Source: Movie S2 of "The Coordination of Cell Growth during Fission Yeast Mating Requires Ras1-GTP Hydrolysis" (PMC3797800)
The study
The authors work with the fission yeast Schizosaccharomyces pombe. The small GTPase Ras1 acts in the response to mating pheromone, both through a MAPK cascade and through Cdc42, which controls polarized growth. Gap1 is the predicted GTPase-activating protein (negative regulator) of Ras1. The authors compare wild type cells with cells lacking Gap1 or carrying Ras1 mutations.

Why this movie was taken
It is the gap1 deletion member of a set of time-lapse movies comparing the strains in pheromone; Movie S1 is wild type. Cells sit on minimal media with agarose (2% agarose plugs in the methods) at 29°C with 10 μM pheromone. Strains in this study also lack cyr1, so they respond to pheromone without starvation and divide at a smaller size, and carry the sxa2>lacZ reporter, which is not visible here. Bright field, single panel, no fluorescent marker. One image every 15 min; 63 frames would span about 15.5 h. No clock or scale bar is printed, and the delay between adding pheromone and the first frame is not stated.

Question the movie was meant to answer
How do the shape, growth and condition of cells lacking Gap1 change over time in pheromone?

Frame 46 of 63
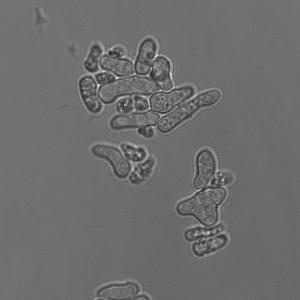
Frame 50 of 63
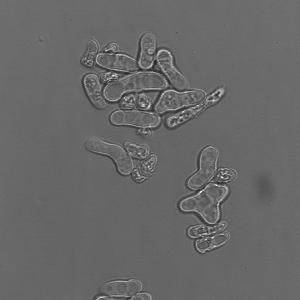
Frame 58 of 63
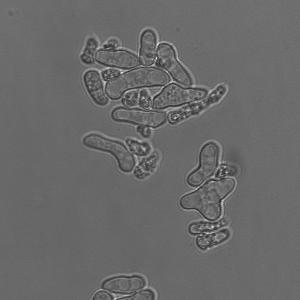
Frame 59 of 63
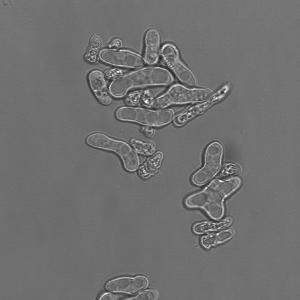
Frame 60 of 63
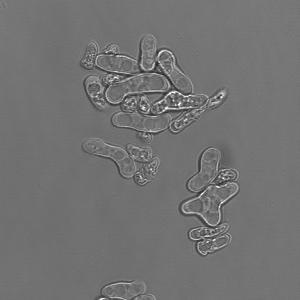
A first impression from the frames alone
The broad daughter raises a shoulder where a neighbour's finger arrives, then lyses alone. Seen: the ragged oval's finger reaches the broad daughter's flank (about 50-54), the broad daughter has an angular shoulder at that junction (50-58), then narrows (59) and clumps (60). The finger-bearing cell stays full. My earlier notes read the shoulder as crowding and did not link it to the arriving finger. Inference: this may be a paired growth site and a partnerless fusion attempt in which only one wall gave way. Established: a wall opened without a committed partner opening should lyse under turgor. If the strain is one mating type, as a sxa2 reporter suggests, no productive partner exists. Moulding into space freed by the dead tapered sister is the main alternative.

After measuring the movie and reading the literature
Squeezed yeast cell bulges into gap, then bursts
In pheromone, one yeast cell lacking Gap1 bulges between two neighbours just after its sister collapses and bursts about two hours later, and because the bulge points into a gap rather than at the neighbour's growing tip it looks more like crowding plus this mutant's known death than a failed mating attempt, although the cause of the burst was not tested.

The tests that would decide the fusion idea (leak dye, Fus1 or Myo52 marker, fus1 deletion, touching versus isolated lysis rates) could not be run. What follows concerns shape, in one cell.

The first reader saw the broad daughter of a waisted gap1-deletion cell raise a shoulder where a neighbour's finger arrives, then lyse alone. The shoulder and the one-sided lysis are real. A corner is present from frame 50, the cell narrows at 59, and its texture doubles at 60 (SD 17 to 36), while the finger-bearing cell keeps its outline. Focus also steps at 59, so the narrowing may be partly optical.

Timing and position differ from the description. The fingertip is on the flank in frames 42-47 with no shoulder. It then slides away, and in 6 of 6 measured frames from 50 to 58 the shoulder's apex is 13-16 pixels from it. The flank is hollow beside the tip and convex in the gap between the large curved cell and the finger's side. The corner appears between 49 and 50 as the cell rotates, just after its tapered sister collapsed at 48. One measurement cuts the other way: in image coordinates the shoulder forms where the tip had been. The cell also moved right by some 6-8 pixels, so whether it is the same piece of wall is unsettled.

Other cells show that neither lysis nor corners require a living contact. The sister lysed with no finger on it. One angular Ras1-G17V cell touching only a dead cell burst between frames 43 and 44. In the gap1-deletion CRIB-GFP movie, 3 of 4 facing pairs with active-Cdc42 caps kept both cells to about frame 95; 1 of 4 lost one cell at 33-34. The main-movie tripod starts to clump at 61-62 beside a living lobe. These two cases keep a contact effect possible.

The strain is a single mating type, so no productive partner exists. The paper reports 88% death at this dose, growth from several sites in about a third of mutant cells, and blames uncoordinated Cdc42. Published work shows that misplaced wall digestion can lyse fission yeast, which could be how these cells die generally; it is untested here.

Verdict: observation partly confirmed, fusion interpretation not supported. Moulding between neighbours is the likeliest source of the shoulder (about 75%), and the lysis is the paper's known phenotype. Only the description of one bulging cell is new, and it is minor.

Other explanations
1. Partnerless fusion attempt at a paired site (about 7%). For: tip and flank touch for 4 h or more, only one cell bursts, the shoulder sits near the former contact in image coordinates, plus the single S6 and tripod cases. Against: no shoulder during frames 42-47 of contact, apex 13-16 px from the tip in 6 of 6 frames, lysis without living contact in 1 S3 cell, 3 of 4 facing pairs in S6 intact.
2. Extra growth tip of the known multi-tip phenotype, unrelated to the finger (about 14%). For: about 33% of mutant cells (n=103) try several sites. Against: the apex fits the inter-cell gap and appears with rotation.
3. Focus or landmark artefact for the shoulder (about 4%). Focus changes at 47, 50, 53-54 and 59, but the corner persists across these planes.
Separate question, the cause of the burst: partner-independent misplaced wall digestion is possible with any of these shapes. Fus1 expressed in mitotic cells can lyse them. It is untested here.

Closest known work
Nearest: PMC3797800 (source, opened). Same: projections from several sites and lysis of gap1-deletion cells in pheromone. Left as new: only the description of one cell bulging between neighbours before it lyses, which is minor.
PMC9671092 (opened in passages). Same: unfocused wall digestion during attempted fusion lyses pairs, and Fus1 in mitotic cells can lyse them. Differs: other genotypes, marked focus.
PMC5409535 (opened in passages). Same: dead cells in mating assays read as possible lysis from deregulated fusion attempts. Differs: self-fertile deletion screen.
PMC6070293 (opened in passages). Same: uniform cortical Ras1 activity in gap1 deletion. Differs: model and FRAP; no lysis in the passages read.
PMC13108886 (opened in passages). Same: ras1-G17V prolongs Cdc42 signalling. Differs: self-fertile mating.
PMC3713066 and PMC3718343: search results only, not opened.

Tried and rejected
Registration and hand landmarks tested whether the shoulder faces the fingertip: it does not in 6 of 6 frames, but it does sit at the tip's former image position. Kymographs were too affected by focus to place the first leak. S3 and S4 crops showed many contacts and lyses but no clear repeat; in S4 a lobe touches a club cell's flank at about 38-40 and both live, while two side-by-side cells there both clump by 44-46. S1 has few cells and no finger-to-flank contact, a weak control. A rate of lysis in touching versus isolated cells could not be made in the main movie, where nearly all cells touch something.

